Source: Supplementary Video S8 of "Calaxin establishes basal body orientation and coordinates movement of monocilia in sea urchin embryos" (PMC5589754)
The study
The authors reduce calaxin, a calcium sensor protein associated with outer arm dynein, in embryos of the sea urchin Hemicentrotus pulcherrimus by injecting a morpholino (MO), and examine swimming, ciliary beating and the structures at the base of cilia. Each ectodermal cell bears one motile cilium.

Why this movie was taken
It shows cilia on a calaxin MO-injected embryo at 24 h post fertilization; Video S7 is the normal counterpart. The stills linked to this movie are from a 2 mM MO embryo. The embryo was held between slide and coverslip and filmed by phase contrast with a high-speed camera (methods: 200 frames per second, so about 5 ms per frame). The image was inverted and background-subtracted to increase the contrast of cilia; there is no fluorescent marker. One panel; playback is 0.15X speed. No clock, scale bar or anterior/posterior label is visible in the frames supplied. The green line at the right edge is unexplained.

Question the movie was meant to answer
How do individual cilia beat, and in what directions relative to their neighbours, when calaxin is reduced?

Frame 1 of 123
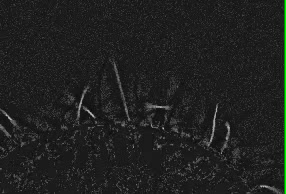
The ectoderm of this 24 h embryo is a single-layered epithelium, and its curved edge carries one motile cilium per cell. Each cilium is a 9+2 axoneme anchored by a basal body. Dynein arms slide neighbouring doublet microtubules to bend it, and outer arms supply much of the speed and power. In a typical ciliary beat, a fairly straight effective stroke pushes water and a curved recovery stroke returns close to the surface. Swimming also needs neighbouring basal bodies to share an orientation, so that their strokes add up. Calaxin binds outer arm dynein and, in sperm flagella, adjusts its activity to calcium. Here the morpholino reduces it, testing whether embryonic cilia still bend normally and beat in a common direction.

At this instant the cilia hold quite different postures: one near the top of the arc extends long and straight, a pair beside it lean toward each other, and farther along one cilium is gently curved while its neighbour hooks at the tip. A segment lying nearly parallel to the surface may be part of a strongly bent cilium. Cilia are therefore present and can bend, but one 5 ms sample cannot separate different beat phases from different beat directions. Apparent length may also reflect tilt out of focus, and background subtraction may hide motionless cilia.

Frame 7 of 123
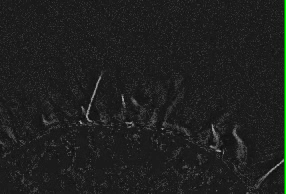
The cilia beat actively despite the calaxin knockdown, and two close neighbours swing in opposite directions within about 30 ms. In the pair that leaned together, one cilium rises from its leftward lean, passes upright and tilts right, its shaft fairly straight above a tight bend at its base. Its neighbour swings from right to left and also bends basally, with the opposite curvature. The outer cilium farther along makes a similar leftward swing. Local doublet sliding, switched across the axoneme, probably produces these bends, so dynein activity is retained.

The near mirror-image postures hint at opposed beat axes, but effective and recovery strokes out of phase could look alike until full cycles are followed. The long central cilium changes angle little, then shortens in view, probably tilting out of the focal plane. The once-horizontal segment turns upright and past it, supporting its reading as the distal part of a strongly bent cilium.

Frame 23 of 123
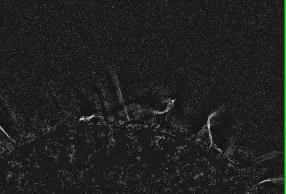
The knockdown cilia sustain beat cycles, and the close pair near the top of the arc again swings in opposed directions. After both bend strongly near the surface, their extended shafts cross; within about 15 ms they stand side by side, the left one having swung left and the right one right, with mirror-image curves near their bases. Both are extended during these opposing sweeps, which favours differently oriented beat axes over phase difference alone, though projection from different depths could contribute. If these are opposed effective strokes, the flows they drive would partly cancel.

The crossed posture resembles the pair in frame 1, about 70 ms earlier, suggesting a rate near 14 Hz. The outermost cilium swings leftward to upright with a fairly straight shaft, and later lies curved and low to the right, consistent with effective and recovery strokes. A central cilium holds a rightward tilt, then a strongly curved one appears there, probably the same cilium bending. Dynein-driven bending therefore persists; basal body orientation remains unseen.

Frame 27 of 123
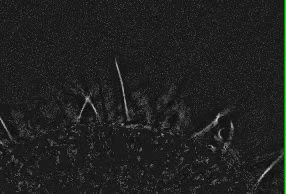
The close pair is starting another mirror-image cycle: both cilia rise from low, bent postures and straighten together until their extended shafts cross. Roughly 60 ms separates this crossing from the last, so the beat is still near 15 Hz and the two stay in step in time while sweeping opposite ways. That repeatability strengthens the case for differently oriented beat axes over a passing phase difference.

Farther along, the upright cilium leans left, bends sharply at its base and probably folds into the small loop near the surface. This looks like a recovery stroke, though overlapping neighbours make tracing uncertain. The outermost cilium unrolls from low and curved to straight and obliquely raised, probably the opening of an effective stroke.

The long central cilium barely changes angle in these 20 ms yet comes sharply into view. It may beat largely along the line of sight, or be moving little; this view cannot decide.

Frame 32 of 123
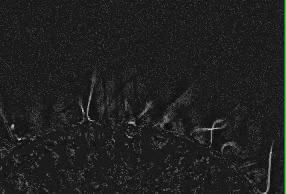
The close pair completes its opposed sweep: the shafts uncross, stand upright side by side, then lean apart within 25 ms. Each bends tightly at its base with the opposite curvature, the basal parts still tilting toward each other as the shafts rotate outward. Switched, local doublet sliding near the base probably drives this, so reduced calaxin has not abolished bend formation.

Farther along, one arched cilium unrolls to upright with a hooked tip, as in late recovery, and the next takes a similar arch about 10 ms later. That could mean one beat axis with a phase lag, or an early recovery in a cilium that strokes the opposite way; posture alone cannot show which. The cilium beside them sinks rightward to nearly parallel with the surface, while the outermost cilium sweeps left to upright, extended above a basal bend, consistent with an effective stroke.

The long central cilium now turns upright and shortens from view as a segment appears near its base, favouring a beat largely along the line of sight over immobility.

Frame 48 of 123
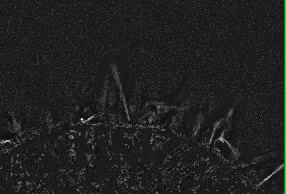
The cilia keep cycling but do not share one rate. The close pair folds low, then rises to a third well-resolved crossing about 65 ms after the last, and parts into opposed sweeps, again near 15 Hz. Persistence over several cycles makes a transient phase difference an unlikely explanation. The outermost cilium sweeps left, curls low beside its base, then extends obliquely to the right again about 105 ms after it last did so, nearer 10 Hz. Dynein output, mechanical load or drag from the coverslip could each cause that difference.

The two neighbours farther along now separate in direction. One leans left and holds that lean for about 35 ms before it bends at its base and folds. The other shrinks to a spot near the surface, rises, and within about 10 ms tilts right and leaves focus. Beat direction is therefore mixed rather than uniformly reversed.

A rightward-leaning central cilium sharpens without much rotation, then bends abruptly; a long straight one comes into view nearby. Both probably beat obliquely to the focal plane.

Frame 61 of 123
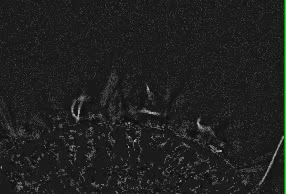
The cilia still form strong bends, but their timing is less regular than the earlier cycles implied. The outermost cilium, straight above its base, turns only about 20-25° toward upright in 65 ms, whereas an earlier leftward sweep took about 25 ms. Its dynein-driven sliding may have slowed or met more load, so my 10 Hz estimate does not hold for every cycle.

Mixed directions recur farther along: one cilium rotates rightward, lowering its extended shaft toward the surface, while its neighbour rises from a low fold and swings back to upright, its tip meeting that shaft. Both then appear as short folded segments.

The close pair rises with one cilium leading by 10-15 ms, so no clean crossing is resolved, yet the two still part: the leading partner leans left while the inner cilium, nearer the long central one, passes upright and leans right. The inner one then folds into a recovery arch, but the partner is probably already rising beside it, about 45 ms after its last rise. This weakens my claim that they stay in step, without excluding opposed axes.

The long central cilium holds its tilt for about 35 ms, then leaves focus. Beside it, another bends sharply mid-shaft, probably in a recovery stroke.

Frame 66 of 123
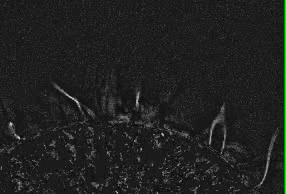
Opposed sweeping persists in the close pair, but its two cilia are no longer in step. The partner is already upright and leans progressively left in a new effective-looking stroke, only about 40 ms after its last one. The inner cilium is still in recovery: its bend travels outward, its shaft unrolls leftward low across the partner, and the straightened shaft then lifts to about 40° above the surface. The shafts cross, yet both now lean left and partly overlap instead of parting as mirror images. Differently oriented beat axes still fit best, with a phase lag added because the partner has beaten faster; this would fit cilia driven by independent dynein cycles with only loose hydrodynamic coupling.

Farther along, the two neighbours unfold from low bends into an arch, their bases apart, their shafts curving toward each other and meeting distally, again suggesting opposed axes.

A central cilium raises its visible distal segment from nearly flat to nearly upright, about 90° in 25 ms, probably an effective stroke. Meanwhile the outermost cilium tilts only slightly further toward upright as a basal bend forms. Bending is therefore retained, but stroke speed differs among cilia; dynein output, viewing angle or drag could explain this.

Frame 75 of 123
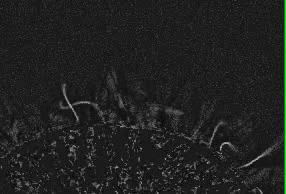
The inner cilium of the close pair now runs from an effective stroke into recovery, showing how a bend travels along the axoneme. First, its fairly straight shaft swings from its left lean to nearly upright in about 15 ms, above a bend close to the base. Over the next 20 ms its basal part folds almost flat on the epithelium while the distal shaft still points up; by 40 ms it arches up from its base, with the curl farther toward the tip. Successive doublet sliding from base to tip probably produces this sequence, so bend propagation survives calaxin reduction. Its partner folds low, then reappears straight and left-leaning across the arch, so the two remain out of step; overlap hides how it rose.

Farther along, the two neighbours that had met part within about 10 ms, one bending left over its base and the other tilting right out of focus, which supports opposed axes. Both then fold and reopen as rightward arches, one raised and one still low; in opposed cilia these could be the end of one recovery and the start of another.

Two cilia cross at the outer end. The outermost, upright above a basal bend, passes vertical and leaves view, while the inner of the two arches, shrinks to a basal stub and swings out straight and rightward.

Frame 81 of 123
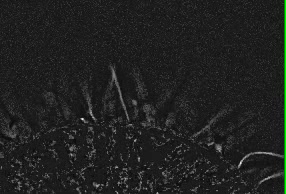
The close pair explains its brief parallel posture: each cilium is at a different stage of an opposed beat. The inner one straightens its arch into a long left-leaning shaft within about 10 ms, then sweeps right to nearly upright over the next 20 ms, probably starting its effective stroke. Its partner, already leaning left with a basal bend, shortens to a bright spot near the surface. It is probably seen almost end-on, so its recovery may swing out of the focal plane. Opposed axes with a phase lag still fit.

At the outer end, the inner of the two cilia lowers its straight shaft rightward for about 20 ms, then bends at its base while the distal shaft stays low, like an effective stroke passing into recovery. The outermost cilium reappears low and curved to the right, as it did before its earlier leftward sweeps. These two neighbours therefore probably also stroke in opposite directions.

The long central cilium holds its angle while coming into focus, and a neighbour rises from nearly flat, then foreshortens to a spot. Both probably beat partly along the line of sight, so beat axes are mixed in three dimensions.

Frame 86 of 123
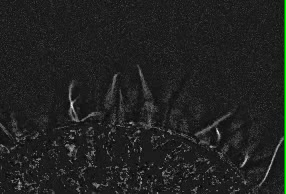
The close pair remains opposed but out of step: the inner cilium enters recovery while its partner rises from one. The inner cilium bends leftward at its base within about 5 ms; its basal part then lies low over the epithelium while its distal shaft stays raised. Its rightward stroke last time therefore seems to have ended near upright. The partner emerges from its end-on posture, arches rightward with a hooked tip, and straightens to upright in about 20 ms. Base-to-tip switching of dynein-driven sliding probably produces both sequences, although crossing shafts make this tracing tentative.

Farther along, two limbs rise, meet distally and separate within 15 ms. They leave in opposite directions, one bending left at its base and the other tilting right out of focus, as these neighbours did before. This favours two opposed axes over a single hairpin-bent cilium.

At the outer end, the arched cilium shrinks to a short basal segment, probably swinging out of focus, while the outermost one sweeps left from low to steep. Several central shafts and a straight rightward one barely rotate, so visible stroke amplitude remains uneven.

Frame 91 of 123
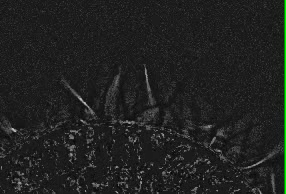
The close pair repeats its opposed cycle with a similar lag. The partner sweeps left from near upright to roughly 45° within about 10 ms, bends at its base, then shortens to a bright trace at the surface, again probably swinging partly toward the line of sight. Meanwhile the inner cilium carries its arch leftward, low over the epithelium, and unrolls into a straight left-leaning shaft. It last opened this way about 70 ms ago, still near 14 Hz. The two thus overlap for a moment, one entering recovery as the other leaves it, poised for its rightward stroke. Dynein activity still switches in an orderly way along each axoneme.

Farther along, the straight cilium that barely moved before lowers rightward to nearly flat, while its neighbour folds into a small loop, probably early in recovery. At the outer end, the inner cilium's short segment lengthens into an extended rightward shaft while the outermost one passes vertical and leaves view, so these two again move in opposite directions. The long central shafts turn little.

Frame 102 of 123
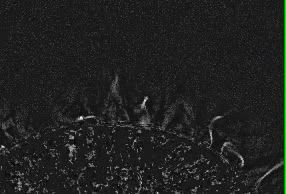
The close pair stays opposed and comes nearly back into step because the partner has gained almost a whole beat. Since they last swept apart together, the partner has swept left five more times and the inner cilium right four, about 53 and 65 ms per beat. The inner cilium swings rightward from its left lean and meets the rising partner near upright after about 20 ms. By 30-35 ms its basal part lies low while its distal shaft tilts right and the partner stands upright. Both then fold down, leaving a short bright trace that probably includes a shaft seen end-on. Unequal beat periods with weak hydrodynamic coupling would let one cilium overtake the other in this way.

A long central shaft, the neighbour of the one followed so far, now clearly bends. It curves at its base, its visible part shortens to a bright spot within about 15 ms, and a low rightward segment then appears and lifts. This looks like a recovery partly out of the focal plane, although overlap leaves the tracing tentative.

Toward the outer end, an extended cilium lowers rightward above a sharpening basal bend, then probably curls under, as expected for effective stroke passing into recovery. Its neighbour folds and reopens upright with a hooked tip.

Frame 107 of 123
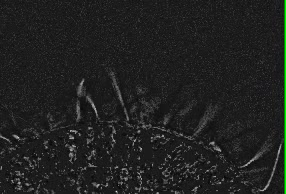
The close pair has come back almost into step and still beats in opposition: both cilia unfold from near the surface together and converge within 25 ms. The partner, probably the shaft rising first, reaches upright; the inner cilium lifts more slowly, still leaning left, until the two nearly meet. A pair that falls out of step and meets again after one cilium gains a beat fits independently driven dynein cycles with weak hydrodynamic coupling, while the opposed beat axes persist.

At the outer end, an arched cilium unrolls from its base into an extended rightward shaft within about 20 ms. The earlier "curling under" was therefore probably a late recovery posture, with crossing shafts confusing the trace. The hooked cilium beside it collapses leftward to the surface over the same time. The outermost one steepens in its usual leftward sweep as a basal bend forms, opposite to the rightward unrolling of its neighbour.

Centrally, the long shaft sharpens with little rotation, while a neighbour's visible tip swings left and leaves focus. Bending thus remains vigorous, but timing and direction stay unshared.

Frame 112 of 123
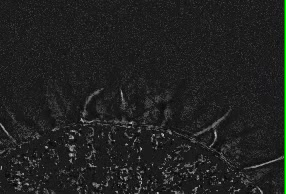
The close pair passes from near-synchronous strokes into opposed recoveries. The inner cilium sweeps from its left lean through upright to a right lean in about 15 ms, extended like an effective stroke. Its basal part then folds leftward, almost flat on the epithelium, while the distal shaft still arches right. It was last upright about 70 ms ago, so it still beats near 14 Hz. The partner leans left, bends basally with the opposite curvature and shortens to a bright spot, probably swinging partly out of plane. Orderly switching of dynein-driven sliding thus persists in both.

Farther along, two limbs rise from separate bases into a smooth arch, then part within about 10 ms: one bends left at its base, its tip merging with a lowering neighbour, while the other tilts right and leaves focus. Two opposed cilia explain this better than one hairpin.

At the outer end, the inner cilium lowers its extended shaft steadily rightward while the outermost one passes vertical and shortens from view, again an opposed pair of movements. The long central cilium sharpens, then loses its basal part from focus, again suggesting an oblique beat.

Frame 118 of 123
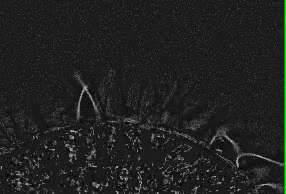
The close pair finishes its opposed recoveries and starts another nearly synchronous, mirror-image rise. In the first 5-10 ms both fold into a short bright trace at the surface. Over the next 20 ms they climb together from separate bases, their straightening basal parts lengthening as the meeting point rises, until the shafts cross. Base-to-tip spread of switched doublet sliding would unroll them this way. They last converged about 55 ms ago, slightly sooner than the usual 65-70 ms, so the period varies while the opposition persists.

The inner of the two outer-end cilia lowers its straight shaft to nearly horizontal, then within 5 ms lifts sharply at its base while the distal part stays low, strengthening the reading of a rightward effective stroke entering recovery. The outermost one reappears low and curved to the right, where its leftward sweeps have begun.

Beside them, a small loop opens into two limbs that meet distally, their lower ends well apart. Two cilia are therefore likely; the second limb slopes down toward the outer-end pair, so it may not be the same neighbour as before. The long central cilium leaves focus within 10 ms, consistent with an oblique beat.

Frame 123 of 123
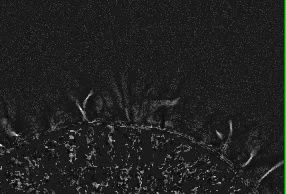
The close pair ends the movie with another opposed stroke pair: the crossed shafts stand upright side by side within 10 ms, then part, the inner cilium leaning right and its partner left by 20-25 ms. Their basal parts already fold toward each other, so bends of opposite curvature are starting recovery. Doublet sliding still switches in order in both axonemes.

Toward the outer end, the two meeting limbs separate within 5-10 ms, one with its own hooked tip, so they are two cilia; the hooked cilium then sweeps left and bends basally. The inner of the two outer-end cilia carries its low shaft out of focus above a basal stub, suggesting a recovery partly out of plane, and begins to extend rightward again, while the outermost one rises leftward from low.

With calaxin reduced, these cilia thus form and propagate bends, but neighbours do not share one direction. Misaligned basal bodies could explain this, but they are not visible here, and attributing the disorder to calaxin loss needs the normal embryo for comparison.

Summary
Each ectodermal cell of this 24 h embryo carries one 9+2 cilium, in which switched, dynein-driven doublet sliding produces bends that drive water. Over about 0.6 s, the cilia kept beating despite calaxin reduction. In a close pair near the top of the arc, the two cilia repeatedly swept in opposite directions. They beat near 15 Hz and nearly in step until about 0.23 s. One then ran ahead, and by about 0.5 s it had gained a whole beat and the two were in step again, parting once more at the end (0.61 s). Over the movie it made eleven strokes to its neighbour's ten, about 17 and 15.6 Hz. In the slower one, bends moved from base toward tip at about 0.29-0.32 s and 0.35-0.38 s, as in a recovery stroke. Farther along, two neighbours repeatedly met and parted, one bending left and the other tilting right out of focus. At the outer end, one cilium swept left from low to steep while the next lowered rightward. Central cilia often left focus, probably beating obliquely. Swimming needs strokes that add up; opposed strokes would partly cancel, though no flow was measured.

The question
Largely answered for how they beat, not for why. Individual cilia still form strong bends and complete recognisable strokes, but neighbours do not share a beat direction. The close pair shows this best: its shafts cross and part as mirror images around frames 14-20, 27-33, 41-46 and 118-123, and opposition persists when the timing slips (frames 60-91). Repetition over many cycles favours different beat axes over phase difference alone. Two further pairs support this: limbs that meet and part at frames 13, 66, 84 and 110, and the two outer-end cilia (frames 76-123). In the normal embryo of Video S7, every cilium that can be traced sweeps the same way along the arc, with a curled recovery close to the surface and a shared rate near 12 Hz. The mixed directions are therefore not simply how this view looks. One embryo and one region each, with basal bodies and the embryo's axis unseen, still cannot show that misaligned basal bodies, or calaxin loss itself, cause the disorder.

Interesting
First, one cilium of the close pair gained a full beat on the other, mostly through two short beats of 40-50 ms at about 0.23-0.32 s, while their opposed directions never changed. Timing and direction may be controlled separately, with independent dynein cycles only weakly coupled by flow. In Volvox, flagella of unequal rate lock when close and slip when farther apart (PMC4113993), and Chlamydomonas flagella slip transiently into a faster beat (PMC3973360). I am fairly sure of the slip, less of the cause. Longer phase tracking at different viscosities, or after removing one cilium, would test coupling.

Second, rates are spread: roughly 22 Hz for one cilium farther along, about 15 Hz for its neighbour, about 10 Hz for the outermost, and a long central shaft that returned to focus only every 130 ms or so (about 7 Hz). Strokes out of the focal plane may hide some beats, so the slow value is the least certain. High-speed multi-plane imaging of control, MO and calaxin-rescued embryos, followed by electron microscopy of basal feet in mapped cells, would test both rate and axis.

Third, the outermost cilium kept a cycle near 100 ms except once, when it slowed partway through its leftward sweep and took about 185 ms (about frames 41-78). A temporary drop in dynein output is possible, but drag or contact is equally plausible, so confidence in the cause is low. Tracking single cilia in a deeper chamber, with and without calaxin rescue, would help.

